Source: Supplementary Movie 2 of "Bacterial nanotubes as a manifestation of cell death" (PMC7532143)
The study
The authors examine bacterial nanotubes, thin membranous tubes reported on bacteria, in Bacillus subtilis. They ask which genes, growth phases and sample preparation methods affect their formation, and what state the cells are in.

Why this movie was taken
To follow individual wild-type cells (strain LK1432) over time after pressure. Cells were stained, resuspended in PBS and placed between a poly-L-lysine-coated slide and coverslip, with about 80 kPa applied to the coverslip for 10 s (the P-GLG method). Time zero is the start of imaging, typically about 30 s after the coverslip was added. Four panels show the same field, identified from their appearance and the methods: top left, phase contrast; top right, SYTOX green (enters cells with permeabilized membranes and stains nucleic acids); bottom left, Nile Red (membranes, red); bottom right, merge. The printed clock runs from 0 to 210 s; the frame interval is not stated. The white scale bar has no printed length (5 µm in the paper's similar figures).

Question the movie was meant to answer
How do phase contrast, SYTOX signal and membrane staining change in individual cells over time, and how are any changes related in time?

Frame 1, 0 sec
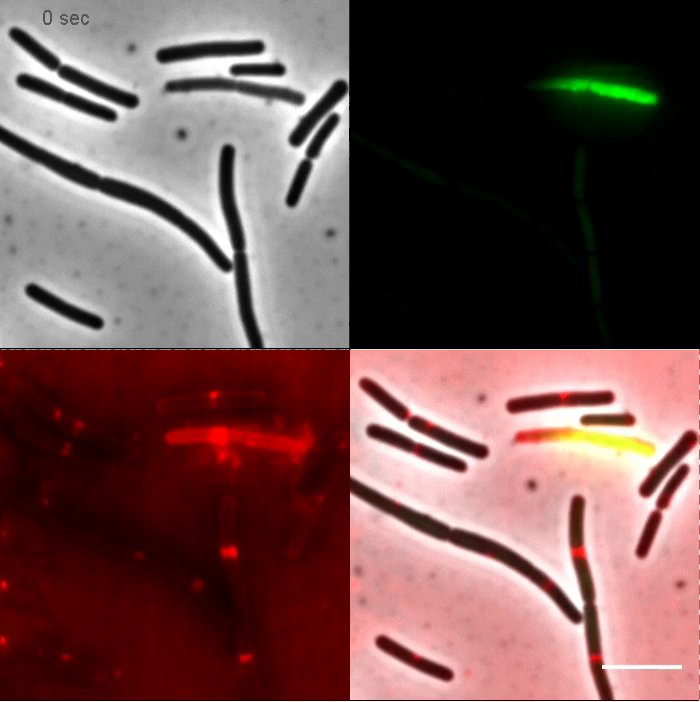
These are wild-type Bacillus subtilis, rods that grow, divide at mid-cell septa and often stay joined in chains. A single cytoplasmic membrane holds in the crowded cytoplasm and ions, while a thick peptidoglycan wall bears the turgor. An intact cell is therefore dense (dark in phase contrast) and excludes SYTOX, while Nile Red reports its membrane, strongest at septa where two membranes lie together. The experiment asks how these three readouts change, and in what order, after brief compression.

Most cells still look intact: they are phase-dark, with faint Nile Red outlines and bright septal bands or spots. One two-cell chain has already failed before imaging began. Both of its cells are grey, having lost roughly a quarter of their phase contrast, yet they keep their rod shape, so the wall is still largely holding. SYTOX is intense in one cell and fades toward the far pole of its sister, perhaps because DNA has leaked out or dye access differs. Nile Red is strong along both, with irregular membrane material outside them near their junction and at one pole, probably extruded through wall breaches. Much fainter strands run on to the junction of a still-dense, SYTOX-negative pair nearby; which cells made them is unclear. Two other chains show very weak SYTOX-channel signal while staying phase-dark; this could be early leakage or background fluorescence.

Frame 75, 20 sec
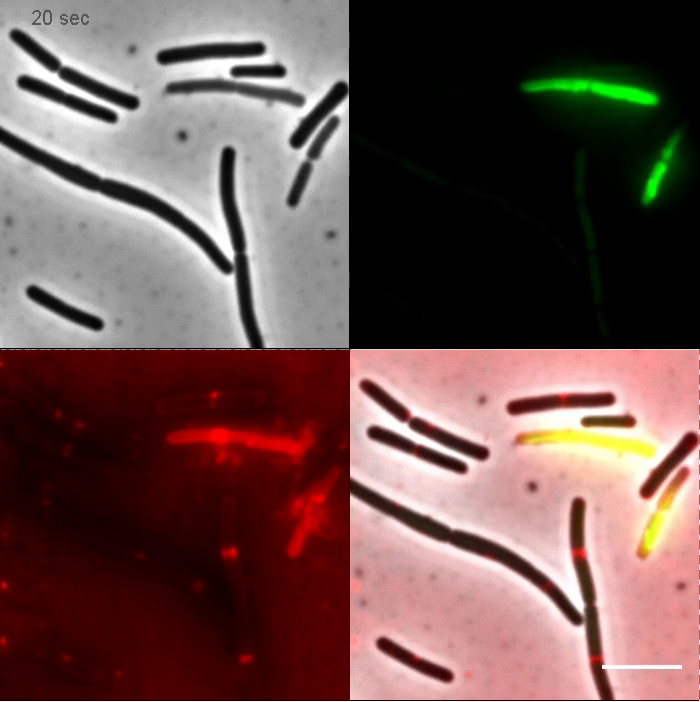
A second two-cell chain, next to the intact rod at the edge of the group, has lysed with no new compression, so damage can turn fatal after a delay. Phase-dark and SYTOX-negative at 0 s, by 10 s both cells are losing density, SYTOX marks mainly one of them, and Nile Red is strong, with abundant irregular membrane material around their junction. By 20 s SYTOX is brighter and reaches farther into the sister. Loss of contents, dye entry and the main membrane extrusion thus share one 10 s step, leaving their order unresolved; faint strands lay at this junction at 0 s, but the first lysed chain could have made them. Probably a wall breach, perhaps widened by autolysins, let turgor push out membrane and cytoplasm; brighter Nile Red may reflect better dye access.

In the first lysed chain, which keeps paling, SYTOX has now filled the sister to its far pole, so the earlier fade more likely reflected incomplete staining than lost DNA. The faint chains stay dark and steady, favouring background fluorescence over progressive leakage.

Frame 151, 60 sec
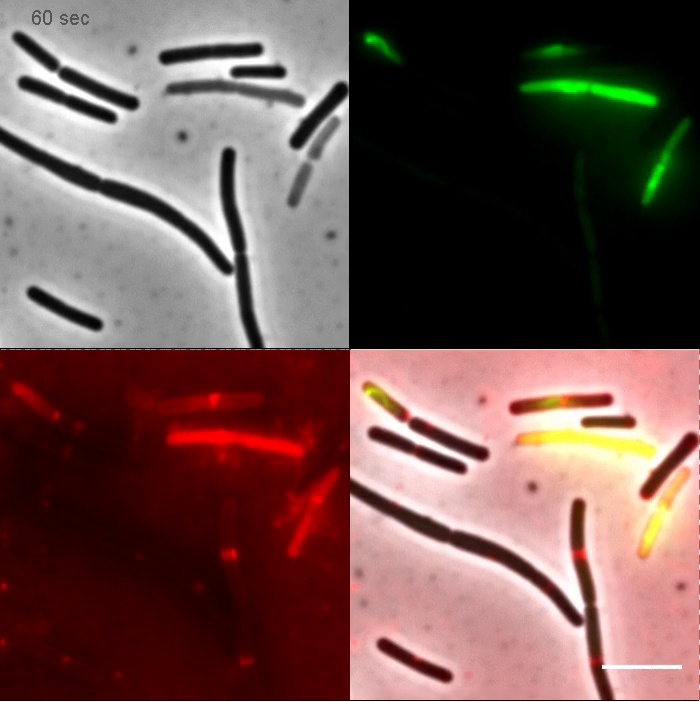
Two more cells are becoming permeable, and now some of the order can be read: Nile Red changes first, SYTOX enters next, and neither has yet been followed by clear loss of density. In the outermost cell of the upper-left chain, weak Nile Red fills the cell at 40 s. A SYTOX spot appears near the free pole by 50 s and extends into a bent strand by 60 s, when Nile Red rises strongly and the cell is still as dark as its sister. SYTOX is probably entering through a small local breach and binding the nearest part of the nucleoid first. The sister stays dark and SYTOX-negative, so the completed septum probably keeps its membrane separate.

In the rod above the first lysed chain, the crisp Nile Red outline gives way at 40 s to weak staining across both halves, about 20 s before SYTOX appears near the septum at 60 s. Nile Red then brightens and hazy membrane material emerges at one pole. Early membrane damage may expose new binding sites to Nile Red before it passes SYTOX.

The second lysed chain keeps paling as its SYTOX evens out between sisters, consistent with continuing loss of contents and dye equilibration. Some extruded membrane around the lysed cells has faded, perhaps dispersing or leaving focus.

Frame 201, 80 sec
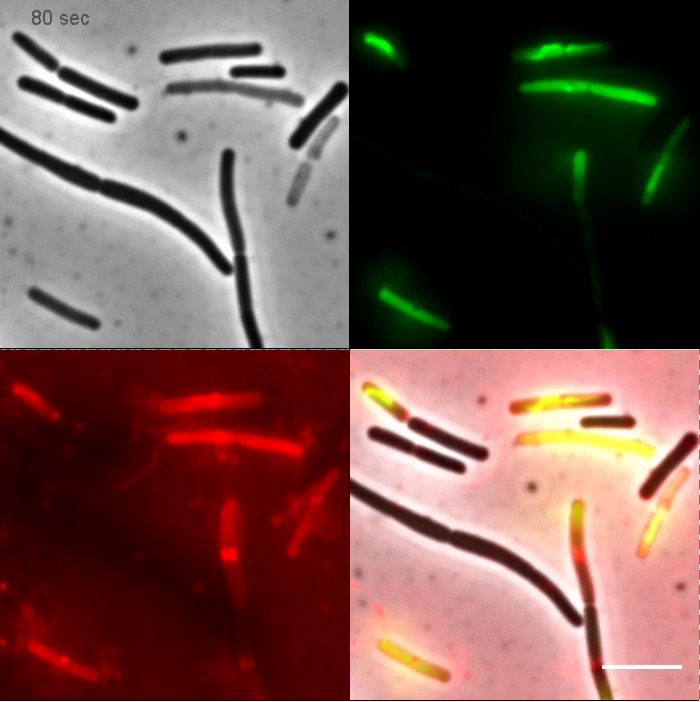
Permeabilization is spreading to more cells, at different speeds. The isolated rod was intact at 60 s, but by 70 s it has SYTOX, external membrane material and lower phase density. By 80 s SYTOX fills it, about a fifth of its phase contrast is gone, and a membrane loop lies by one pole. Its breach probably let dye in and contents out almost together.

In the central chain, the end cell and its neighbour fail together. At 70 s Nile Red jumps in both, as far as the next junction, and by 80 s both are slightly paler, although SYTOX stains only the end cell, from its free pole. The bright septum between them is therefore not sealing off the damage; a breach at the pole probably serves both, with SYTOX caught by the first DNA it meets. New SYTOX also appears at the chain's far end by 80 s, in a cell that is still dark.

Above the first lysed chain, the rod's SYTOX now extends past its septum and its density begins to fall. A thin Nile Red thread, absent at 60 s, reaches out from the lysed chain's pole at 70 s and is longer by 80 s. It was probably extruded by this chain, already dead for over a minute, although the leaking rod beside it is another possible source.

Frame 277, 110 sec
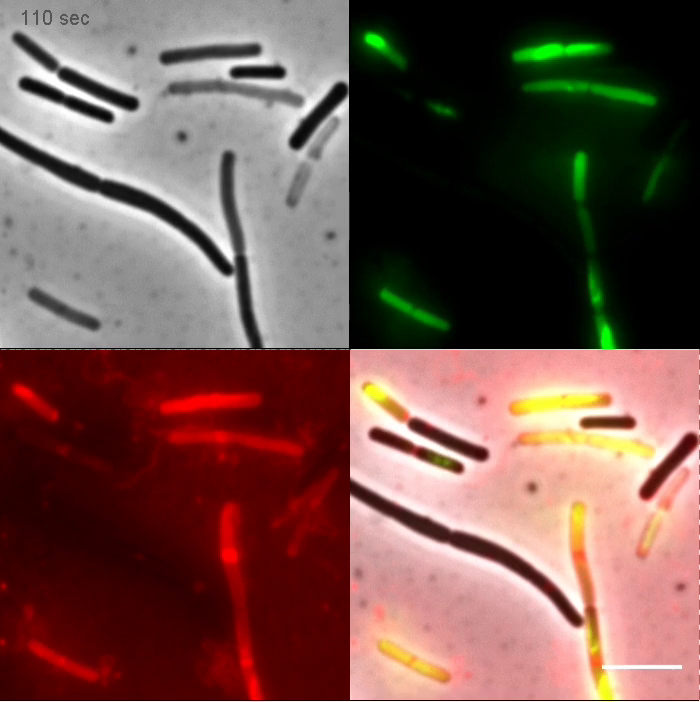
Cells that took up SYTOX earlier are draining gradually. The rod above the first lysed chain, SYTOX-positive since 60 s, has lost nearly a quarter of its phase contrast, and SYTOX fills both sides of its septum. Its paling was already detectable by 80 s, so dye entry led density loss by only about 10–20 s; the loss itself is slow. Small breaches probably admit dye quickly while bulkier contents drain or escape as the wall weakens.

In the central chain, the end cell and its neighbour keep paling in step, with a sharp boundary at the next junction. The neighbour's SYTOX starts to rise only at 90 s, after its density had begun to fall, so strong DNA staining is not a precondition for emptying. From the far end, SYTOX brightens by 90 s and patchily marks the next cell by 100 s, both only slightly paler; hazy membrane spreads alongside.

A second Nile Red strand, ending in a loop, appears by 90 s from the haze at the pole of the rod above, so tube-like membrane again emerges beside a permeable cell. By 110 s, one cell in the lower pair of the upper-left group shows nucleoid-like SYTOX patches while still dark. SYTOX fades in the oldest lysed cells, through DNA loss or bleaching, while the long chain remains intact.

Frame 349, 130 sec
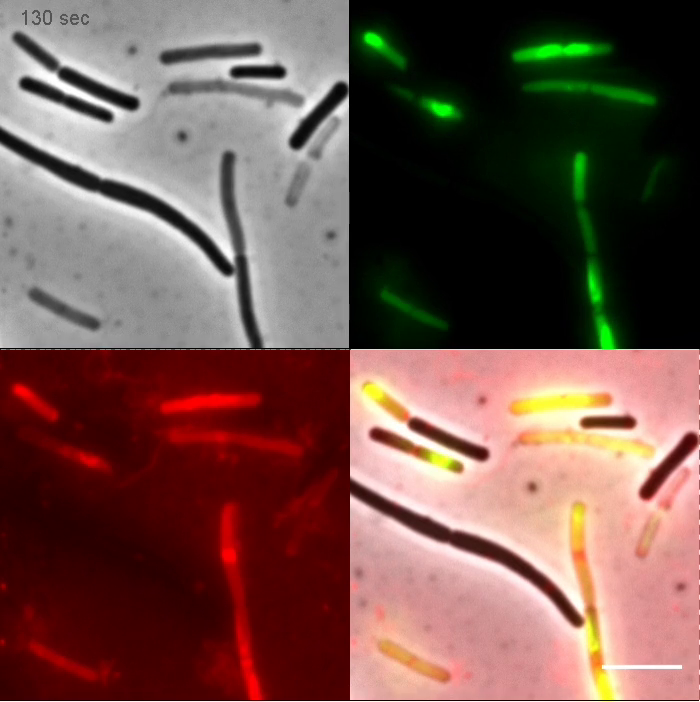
The lower cell pair of the upper-left group is now failing from one cell toward both, again with dye entry ahead of most density loss. In the first-hit cell, SYTOX jumps from dim nucleoid-like patches to a bright mass by 120 s and is brighter still at 130 s. Its sister shows a faint SYTOX strand, and Nile Red rises in both, yet both have paled only slightly. Dye is probably passing through enlarging membrane defects; whether the sister's came across the septum or through its own breach is unclear.

In the central chain, SYTOX fills more of the slowly paling third cell and keeps rising in the paler neighbour, so dye entry there was delayed rather than absent.

The isolated rod loses nearly half of its SYTOX while its phase density falls only a little. The central end cell, permeable for a similar time, keeps its SYTOX, so bleaching alone is unlikely; DNA escape or degradation probably contributes. The long chain remains dark and unstained.

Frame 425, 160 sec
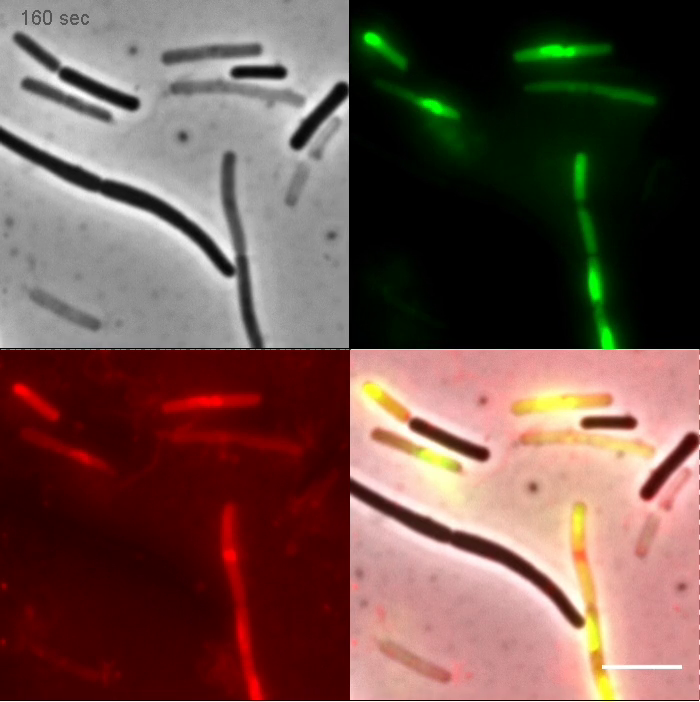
The lower pair of the upper-left group now bursts outward, and nucleic acid probably escapes before most of the cytoplasm does. By 140 s the bright SYTOX mass in the first-hit cell has spread into a strand reaching its free pole, where a spot and hazy cloud emerge while both cells are still almost as dark as before. SYTOX concentrates in the sister near the septum by 150 s. By 160 s the bright mass lies in the first-hit cell, the cloud is wider, and both cells have together lost more than a third of their phase contrast. The sister's chromosome was probably drawn through an incomplete or broken septum toward the polar breach, though redistribution within each cell is possible.

At 140 s the isolated rod loses density, SYTOX and Nile Red in one abrupt step, and its SYTOX is nearly gone by 160 s, as if its breach suddenly widened. In the rod above the first lysed chain, SYTOX withdraws from the cell ends toward mid-cell as density drops. The central chain's third cell keeps paling slowly.

The outermost upper-left cell has lost only about a fifth of its contrast after 110 s of SYTOX staining, so permeability does not set a fixed schedule for emptying.

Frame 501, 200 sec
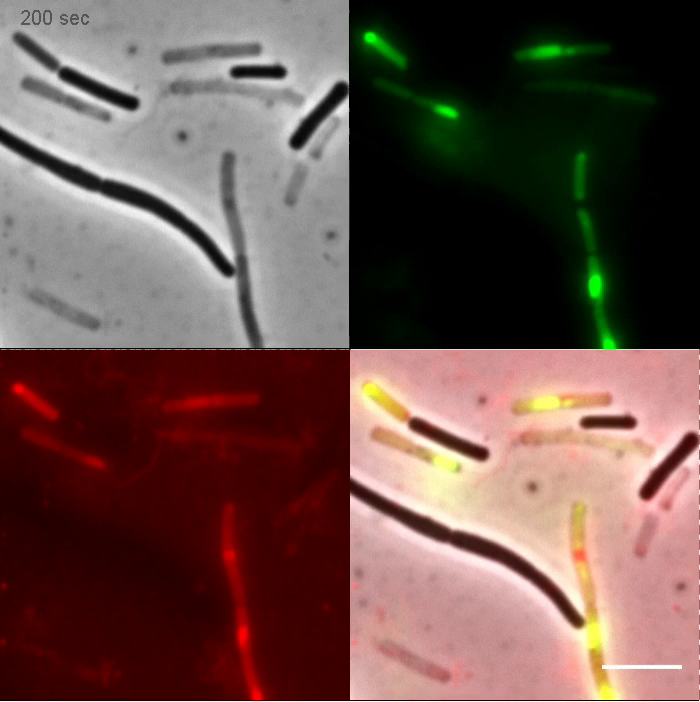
No further cells fail over these 40 s. The permeable cells keep emptying while their remaining DNA reorganizes inside rod-shaped walls. Between 160 and 170 s the central chain's end cell and its neighbour each lose density, about a quarter of their SYTOX signal, and some Nile Red in one step, while the third cell shows no such drop. Two cells changing at the same moment probably share cytoplasm across an incomplete or broken septum, emptied by a breach that suddenly widened.

In the lower pair of the upper-left group, the SYTOX mass slides to the free pole beside the external cloud, with a thin strand trailing back, and both cells pale further. This supports slow outflow through a polar breach, with the chromosome perhaps too large or tangled to leave quickly. SYTOX also gathers into a compact body in the central chain's third cell, and to one side of the septum in the rod above the first lysed chain. Nucleoids may collapse or be displaced as cytoplasm drains. Matching Nile Red spots could be spectral bleed-through.

The first lysed chain loses SYTOX, consistent with DNA loss plus bleaching. The outermost upper-left cell greys slowly beside a sister that stays dense. That sister, the short rod and the long chain remain dense and SYTOX-negative, so damage does not inevitably spread to neighbours.

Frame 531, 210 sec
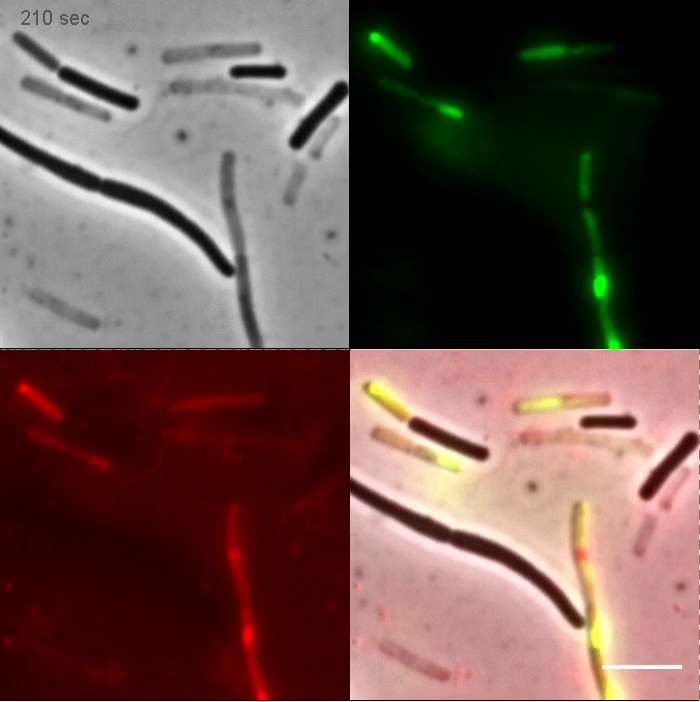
No new cell becomes permeable in this last step, but the dead rods are still losing and rearranging their contents. In the rod above the first lysed chain, which pales further, the compact SYTOX body flattens into a dimmer, more even block that stops abruptly partway along the cell, probably at the septum; signal beyond the septum falls most. The chromosome there has probably loosened or shifted as fluid moved, although loss of its densest part would look similar. The matching Nile Red spot weakens too, supporting bleed-through. In the central chain's third cell, by contrast, the SYTOX body stays compact.

The first lysed chain continues to lose SYTOX, through DNA loss, bleaching or both. The lower upper-left pair keeps its polar mass and external cloud, so its DNA has not fully escaped. SYTOX's sideways offset from the rods is channel misalignment, not leakage through their sides.

The emptied walls remain rod-shaped, while the long chain and other dense cells still exclude SYTOX, showing that cells in the same compressed sample can meet very different fates.

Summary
An intact *B. subtilis* cell keeps its cytoplasm dense behind one membrane, while its wall bears turgor. After compression, cells lost this barrier one by one or in adjoining pairs. One two-cell chain was already lysed at 0 s, and a second lysed by 10–20 s. The outermost upper-left cell and the rod above the first lysed chain took up SYTOX by 50–60 s. The isolated rod and the central chain followed at 70–100 s, and the lower upper-left pair at 110–130 s. Nile Red rose as cells became permeable or shortly before, and membrane haze, loops and two long strands appeared around dead or dying cells. Cytoplasm then drained, gradually or in sudden steps, probably through local breaches, leaving pale rods whose walls kept their shape. Similarly, *B. subtilis* making an endolysin extrudes membrane through wall holes while most of the wall persists (PMC5589764). In the oldest ones SYTOX and Nile Red later faded, consistent with loss of DNA and membrane, plus some bleaching. One sister cell, the short rod, the edge rod and the long chain stayed dense and SYTOX-negative to 210 s.

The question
The movie answers this clearly for the sequence, and only partly for cause. Nile Red brightening comes in the same 10 s step as SYTOX entry or 10–20 s earlier (outermost upper-left cell, rod above the first lysed chain, central neighbour). Phase density starts to fall in the same step (second lysed chain, isolated rod) or within about 10–30 s, but the loss then takes from tens of seconds to minutes. The central neighbour is an exception: it pales by 80 s, before its SYTOX rises at 90 s. Most extruded membrane appears with or after permeabilization, and no dense, SYTOX-negative cell clearly produced any, although faint strands of unclear source lay beside the second pair at 0 s. Without an uncompressed control, the movie cannot show that pressure caused the failures.

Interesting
Sister cells can have separate or shared fates. The outermost upper-left cell is permeable from 50 s, yet its sister stays dense to 210 s, suggesting that a completed septum seals off damage. The central end cell and its neighbour instead change together at 70 s and again at 170 s, despite a bright septal band, suggesting an open or broken septum. I am fairly confident of the timing, less of the septal state. Testing: laser-puncture one cell in chains with labelled septal stages.

Emptying is not set by dye entry. The outermost upper-left cell loses about a third of its phase contrast over 160 s, while the isolated rod loses a fifth by 80 s and drops again abruptly at 140 s. Breach size or autolysin activity may differ. The variation is clear, its cause a guess. Testing: track leakage of differently sized fluorescent proteins, with and without autolysin mutants such as *lytC* or *lytF*.

Nucleic acid moves and compacts inside dead rods. In the lower upper-left pair, a SYTOX cloud emerges at the pole at 140 s, before most density is lost, and the remaining mass moves there by 200 s, while the central third cell's compacts. Outflow may drag or collapse nucleoids. I am moderately confident. Testing: image a tagged nucleoid protein and chromosomal loci, and add DNase outside.

